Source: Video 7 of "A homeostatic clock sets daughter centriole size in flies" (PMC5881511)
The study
The authors film living early Drosophila melanogaster embryos, which are syncytia whose nuclei divide rapidly and nearly in synchrony near the surface. They measure how daughter centrioles grow and test what the kinase Plk4 does in this growth.

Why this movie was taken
It is part of the description of Plk4 at centrioles in unperturbed nuclear cycles. The embryo, in nuclear cycle 12, expresses Plk4-GFP (green) from the Plk4 promoter in a Plk4 mutant (Aa74 homozygous) background, so the tagged protein replaces the normal one. Jupiter-mCherry (red) marks microtubules, which the authors use to judge cell-cycle stage. Single two-colour panel; spinning-disk confocal, 17 slices 0.5 µm apart, every 30 s at 21°C; probably shown as a projection. The printed clock runs from 00:00 to 10:30; it is labelled "s" but the paper's matching figure uses minutes:seconds. Scale bar 10 µm.

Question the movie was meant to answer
How does the Plk4-GFP signal at centrioles behave over the nuclear cycle, relative to the microtubule stages?

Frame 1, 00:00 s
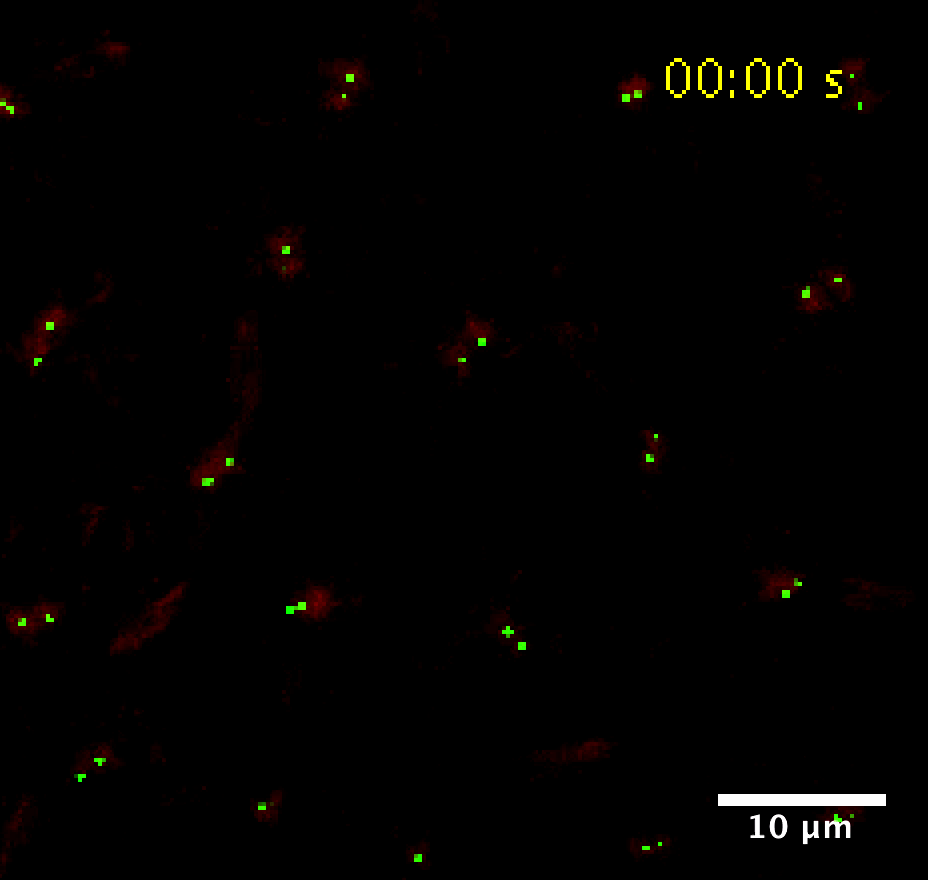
Each nucleus in this syncytial embryo shares its cytoplasm with its neighbours and is served by centrosomes, in which centrioles recruit pericentriolar material that nucleates microtubules. At the end of mitosis the mother and daughter centriole disengage, and each then templates one new daughter during S phase. Plk4 starts this process: other work shows that it binds the mother centriole through Asterless, concentrates at one site and phosphorylates Ana2, so that Ana2 and Sas-6 can build the cartwheel. Here Plk4-GFP replaces the normal kinase, so its signal reports how much Plk4 sits at each centriole. The movie asks whether that amount is constant or changes with the cycle.

The embryo appears to be leaving mitosis and entering S phase of cycle 12. Most centrosomes carry two Plk4-GFP foci about 1–2 µm apart, often with a small Jupiter-labelled aster around each, as expected for disengaged centrioles moving apart. No spindles are present, but elongated microtubule bundles lie between some centrosomes, probably central-spindle remnants of the previous division. Plk4 is therefore already at centrioles as the cycle begins. Some pairs are unequal, perhaps because the older centriole holds more Plk4, though high display contrast makes spot size a poor measure of amount.

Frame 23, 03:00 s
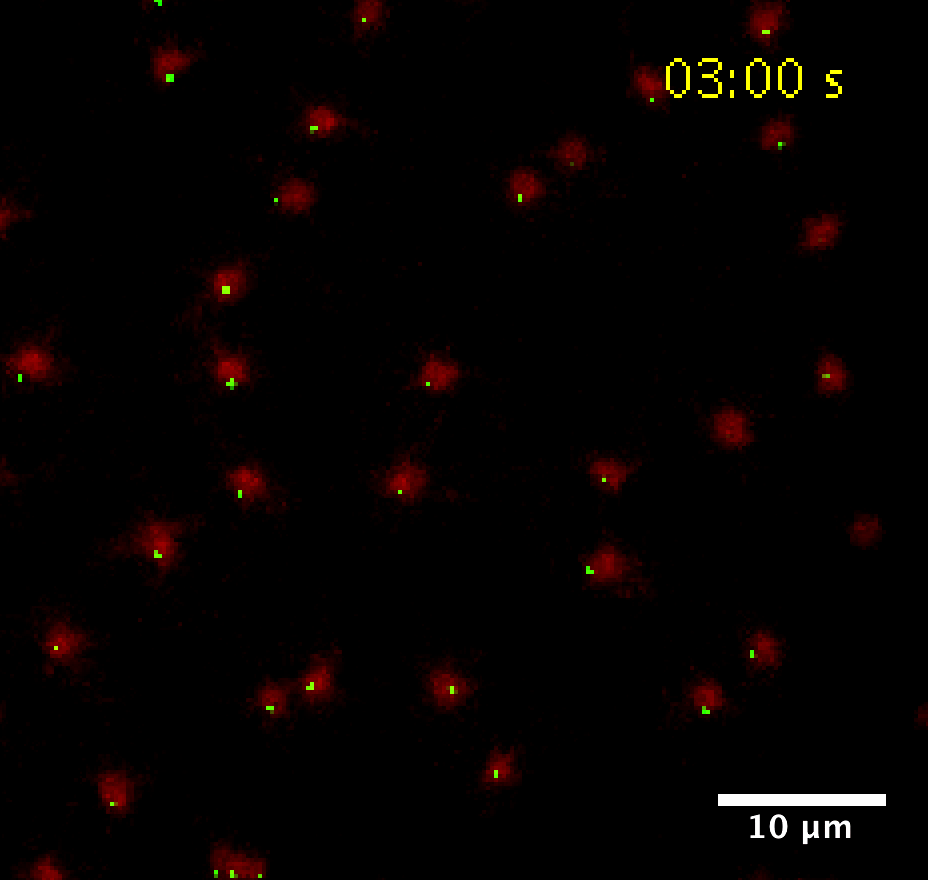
The sibling centrosomes are separating around their nuclei as the embryo moves through S phase of cycle 12, and their centrioles are losing Plk4. Pairs that began 1–2 µm apart now mostly sit 3–6.5 µm apart, probably pushed and pulled by kinesin-5, dynein at the nuclear envelope and cortical forces. Each organises a larger, stronger Jupiter-labelled aster, consistent with growing microtubule nucleation by its pericentriolar material. The midzone-like bundles had almost disappeared by 00:30, which supports their reading as remnants of the last division.

Visible Plk4-GFP stays nearly level for the first minute, then falls to about 60% of its starting total by 03:00, when a few asters show almost none. Saturated foci could hide an earlier decline. The strengthening asters argue against a general loss of focus, though bleaching remains possible; a later recovery would argue against it. Daughter growth is expected in this window, so Plk4 may be leaving while it proceeds, perhaps because its phosphorylation of Asterless lowers their affinity, as proposed in fly embryos (PMC7327525), or because autophosphorylation marks it for SCF–Slimb degradation.

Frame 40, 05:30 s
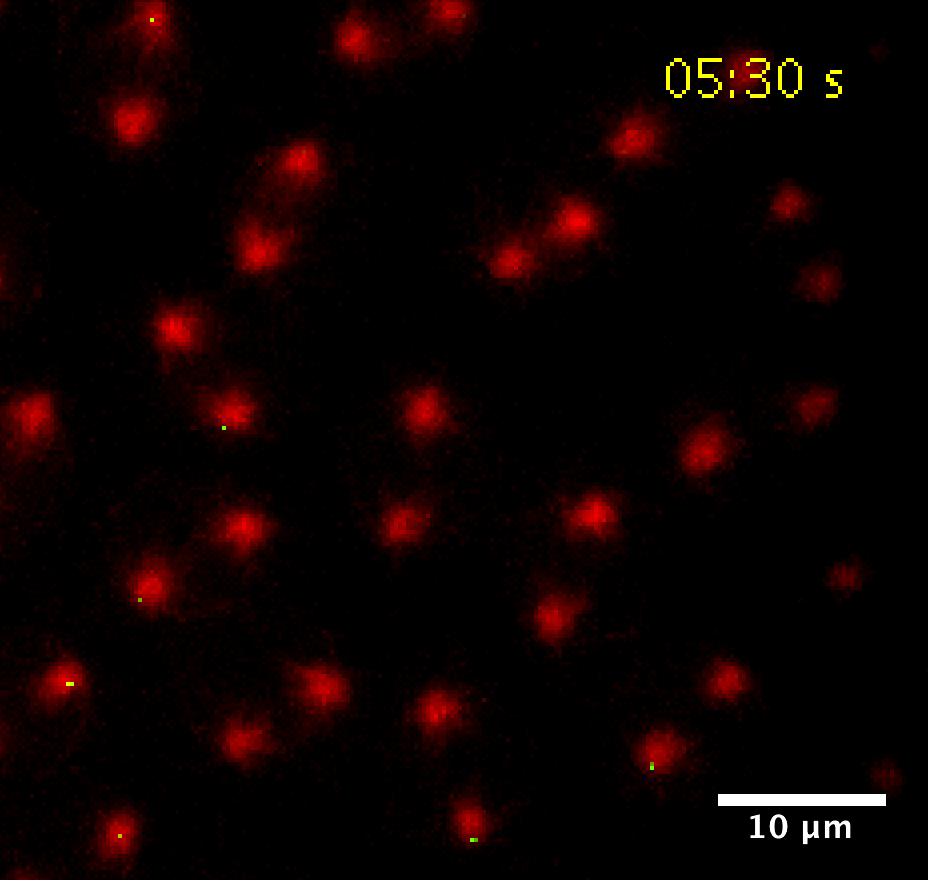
The embryo is passing from late S phase into mitosis, and its centrioles now hold the least Plk4 seen so far. Plk4-GFP kept fading gradually, to about nineteen foci at 05:00, then most dropped out by 05:30, leaving only about seven small ones among roughly thirty asters. The display threshold may make this last step look sharper than the underlying loss.

The asters change on a different schedule: Jupiter signal stays fairly steady until about 04:30, then rises sharply by 05:30 as the asters brighten and broaden. Rising Cdk1 and Polo activity probably drives this by enlarging the pericentriolar material and its γ-tubulin supply. Toward one side of the field, several sibling pairs already have Jupiter signal filling the space between them, so nuclear envelopes there may be starting to open; pairs near the dimmer embryo edge have none yet. Most siblings finish separating by about 04:00 and sit 4.5–7 µm apart.

Centrosomes therefore gain microtubules while losing Plk4, so Plk4 does not simply track centrosome size. Plk4's departure could help end daughter growth, though in fly embryos Cdk phosphorylation of Ana2 also limits it (PMC9442473); this movie tests neither. Bleaching is still not excluded.

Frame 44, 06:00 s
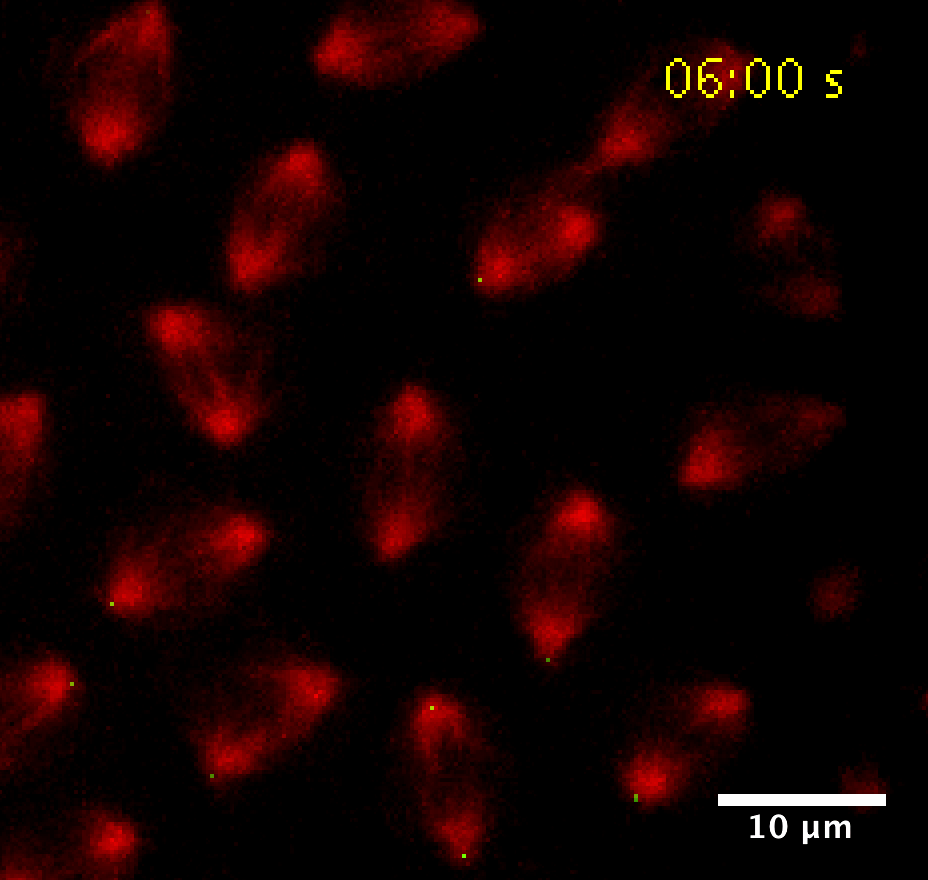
The embryo has entered mitosis of cycle 12: most nuclear envelopes have probably begun to open, and each pair of sibling centrosomes has become the two poles of a spindle. Within 30 s, the filling that had begun between a few pairs spreads, and Jupiter-labelled microtubules occupy the space between paired asters almost everywhere, as expected when Cdk1 activity rises in a shared cytoplasm. In fly embryos the envelope opens first near the centrosomes, letting microtubules reach the chromosomes. Several spindles here have brighter sides and a dimmer middle, suggesting prometaphase, though chromosomes are unlabelled. The aster centres move apart by only about 0–1 µm, so the spindles form by microtubules filling an existing gap more than by the centrosomes moving apart.

Plk4 does not follow this change. About eight tiny Plk4-GFP foci remain, versus seven before, mostly at the outer ends of the poles and not always on the same centrosomes, so they sit near the display threshold. Most Plk4 loss thus came before spindle assembly, and mitotic entry has not yet brought clear recruitment back.

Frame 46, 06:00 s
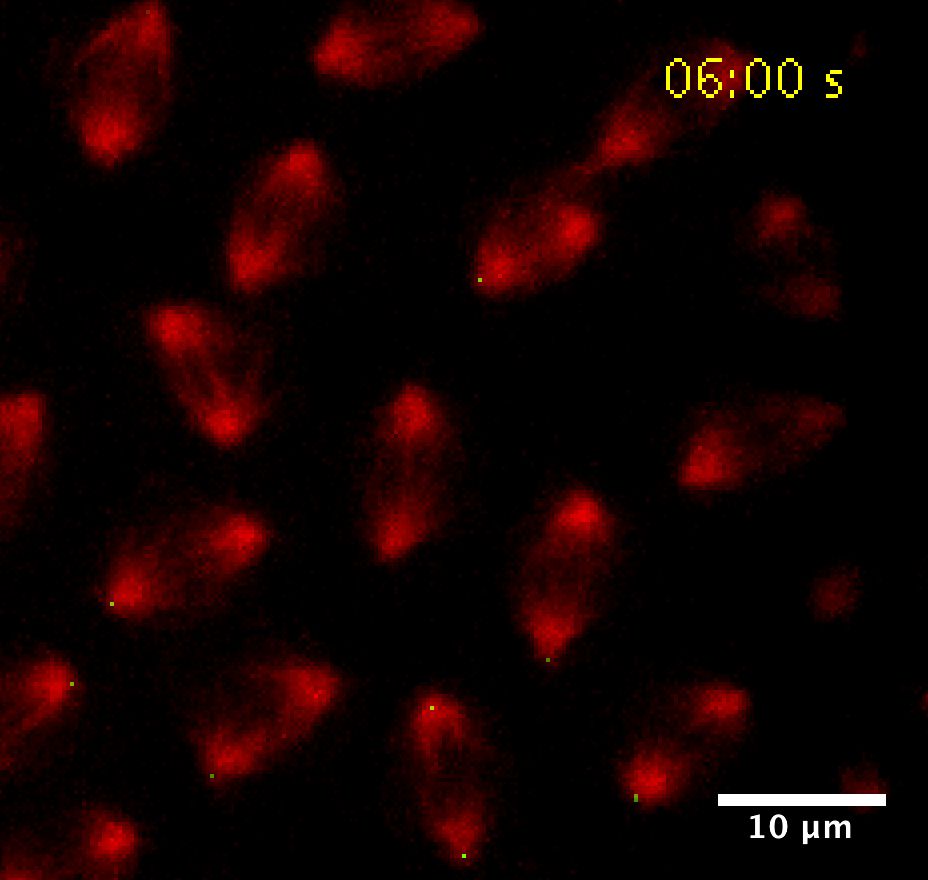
The embryo has not advanced: the clock still reads 06:00, and the spindles and the eight or so Plk4-GFP foci are identical, so this is the same time point shown again rather than a pause in mitosis. The unchanged foci therefore do not show that Plk4 is stably held at those centrioles, and the unchanged spindles do not show that prometaphase has stalled.

The state remains early spindle assembly with centriolar Plk4 near its minimum. Only one complete spindle has a detectable focus at both poles; the others have one or none. Because all these centrioles share one cytoplasm, this patchiness more likely reflects small differences around the display threshold than distinct cell-cycle states, though real differences between older and younger centrioles remain possible. Whether Plk4 returns during mitosis, which would also argue against bleaching, is still open.

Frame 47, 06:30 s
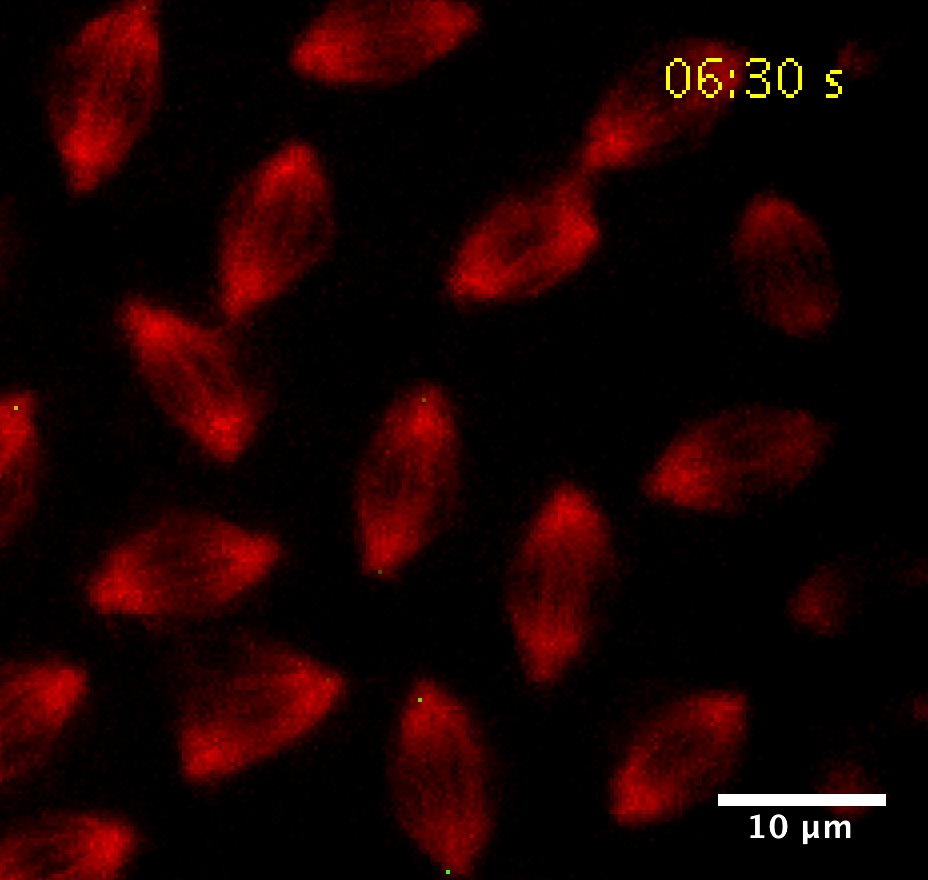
The embryo's spindles are maturing, probably from prometaphase toward metaphase. Jupiter-labelled microtubules now run through the formerly dim middles in nearly every spindle, and the round polar asters have tapered into focused poles. The one pair that still looked like two separate asters has become a complete spindle, so the nuclei remain nearly synchronous. Microtubules growing from centrosomes, chromatin and existing microtubules (through augmin) probably fill the spindle together, while dynein and Ncd focus its ends. The poles also move about 1–2 µm farther apart. This is probably kinesin-5-driven spindle elongation rather than anaphase, because no cleared midzone is visible.

Plk4 stays near its minimum, with about five or six tiny foci. Only one spindle keeps a focus at both poles; its centrioles move from about 9 to 10.5 µm apart. Most other foci have vanished, while faint ones appear at previously blank poles. This exchange supports fluctuation around the display threshold, not recruitment to particular centrioles.

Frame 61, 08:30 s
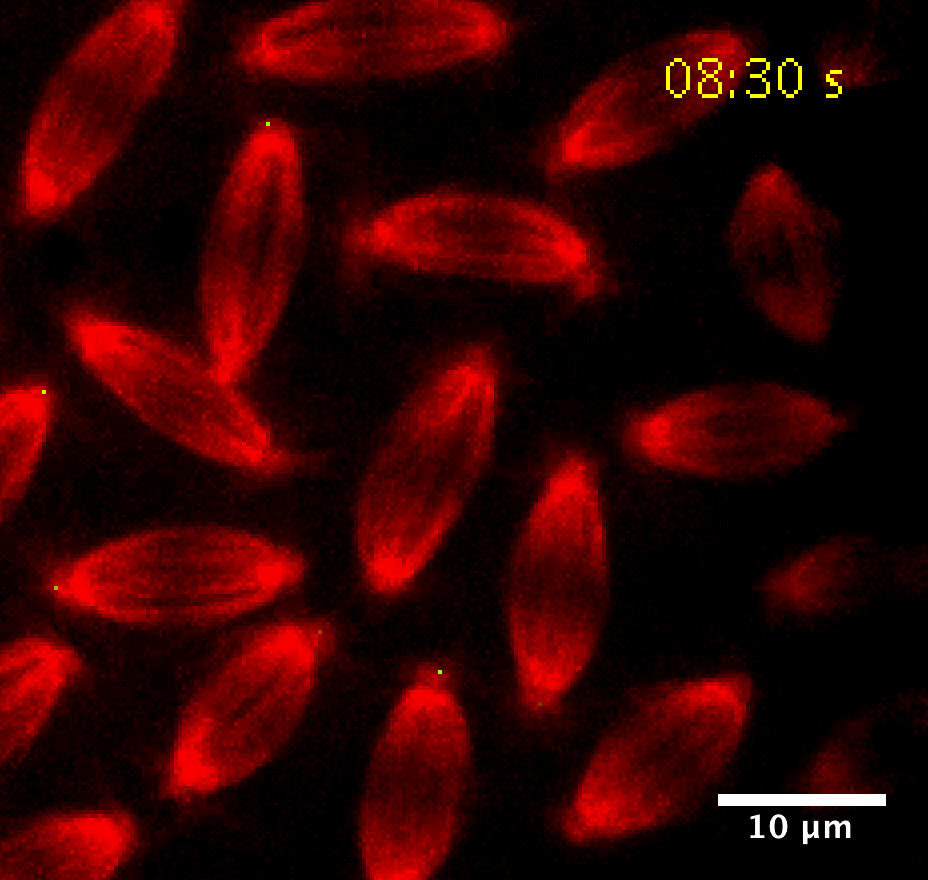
The embryo has passed through metaphase and, by 08:30, probably begun anaphase. The spindles lengthen slowly, from about 11 to 13–14 µm between 06:30 and 08:00, then most gain another 1–2.5 µm within 30 s. The gain is largest on the side of the field that entered mitosis first and smaller toward the other side and the dimmer embryo edge, so anaphase appears to spread with a slight delay. The change fits APC/C-driven cyclin B and securin destruction. In fly embryos, cyclin B loss lets Patronin block depolymerisation at the poles, so kinesin-5 sliding becomes elongation, and this anaphase B step follows a distinct anaphase A (PMC5192431). Jupiter-labelled bundles brighten and straighten, and fine astral microtubules extend beyond several poles. Chromosomes are unlabelled, so their separation is inferred.

Plk4 falls to its lowest, with only about one to three foci between 07:00 and 08:00, then about four clear and two faint ones lie at or just beyond spindle poles at 08:30. One pole keeps a strengthening focus from 07:30 onward, hinting that its centriole is regaining Plk4. The total still only matches 06:30, so general recovery, and the bleaching question, remain unsettled.

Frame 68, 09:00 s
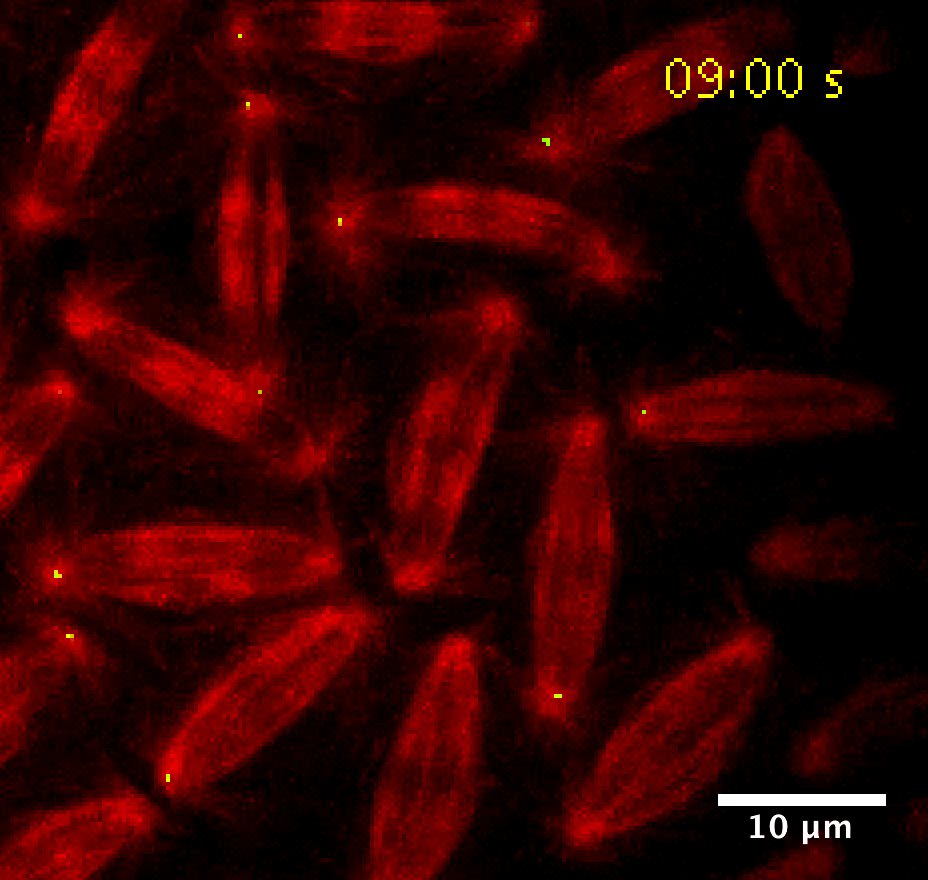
The embryo is moving through late anaphase, and its centrioles are regaining Plk4. Spindles lengthen by about another 2 µm, to 15–18 µm, supporting the anaphase inferred earlier. Jupiter-labelled microtubules thin near many poles, probably as kinetochore fibres shorten and antiparallel midzone bundles keep sliding. Poles become distinct asters with fine radiating microtubules. Spindles toward one side still look more uniform, again suggesting a slight mitotic wave.

Plk4-GFP foci rise from four clear and two faint to about eleven, nearly all at spindle poles and some larger; one spindle appears to have a focus at both. One earlier focus disappears, so some remain near the display threshold. Average Jupiter signal is unchanged and the poles dim, which argues against better focus, and the recovery argues against bleaching as the sole cause of the earlier loss. In fly embryos centriolar Plk4 is known to start rising in M phase, entrained by the Cdk/cyclin oscillator, perhaps because a phosphatase resets Asterless (PMC7327525). Falling Cdk1 activity may contribute: in vertebrates Cdk1–cyclin B can compete with Plk4 for STIL, the Ana2 homologue, but that mechanism is questioned in flies (PMC9442473). Plk4 thus returns before the next S phase, perhaps priming centrioles for duplication.

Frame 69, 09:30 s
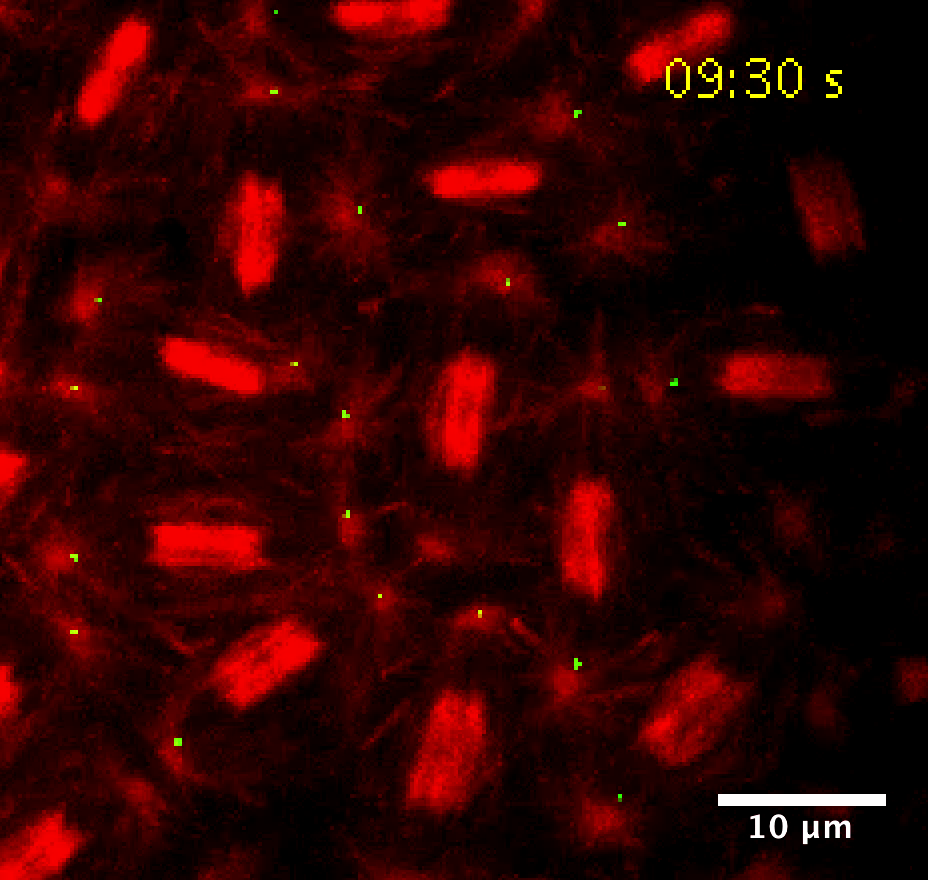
The embryo has entered telophase, and its centrioles are clearly reloading with Plk4. Jupiter-labelled microtubules have withdrawn from the half-spindles and packed into intense central bundles about 6–7 µm long, probably as kinetochore fibres disassemble while crosslinkers such as Feo and kinesins stabilise the antiparallel overlap. The dark gaps between bundle and poles are where daughter nuclei should be reforming. Poles stay about 15–17 µm apart, so elongation has largely stopped. These bundles are probably the precursors of the midzone remnants seen at 00:00.

Plk4-GFP foci rise from about ten or eleven to roughly nineteen or twenty, and at least five spindles now have one at both poles, against at most one before. Recovery is therefore shared across the syncytium, as expected from falling Cdk1 activity, and it happens while the polar asters weaken, so Plk4 again moves opposite to aster strength. Each pole still shows one focus, so separation of the disengaging centrioles is not yet resolved.

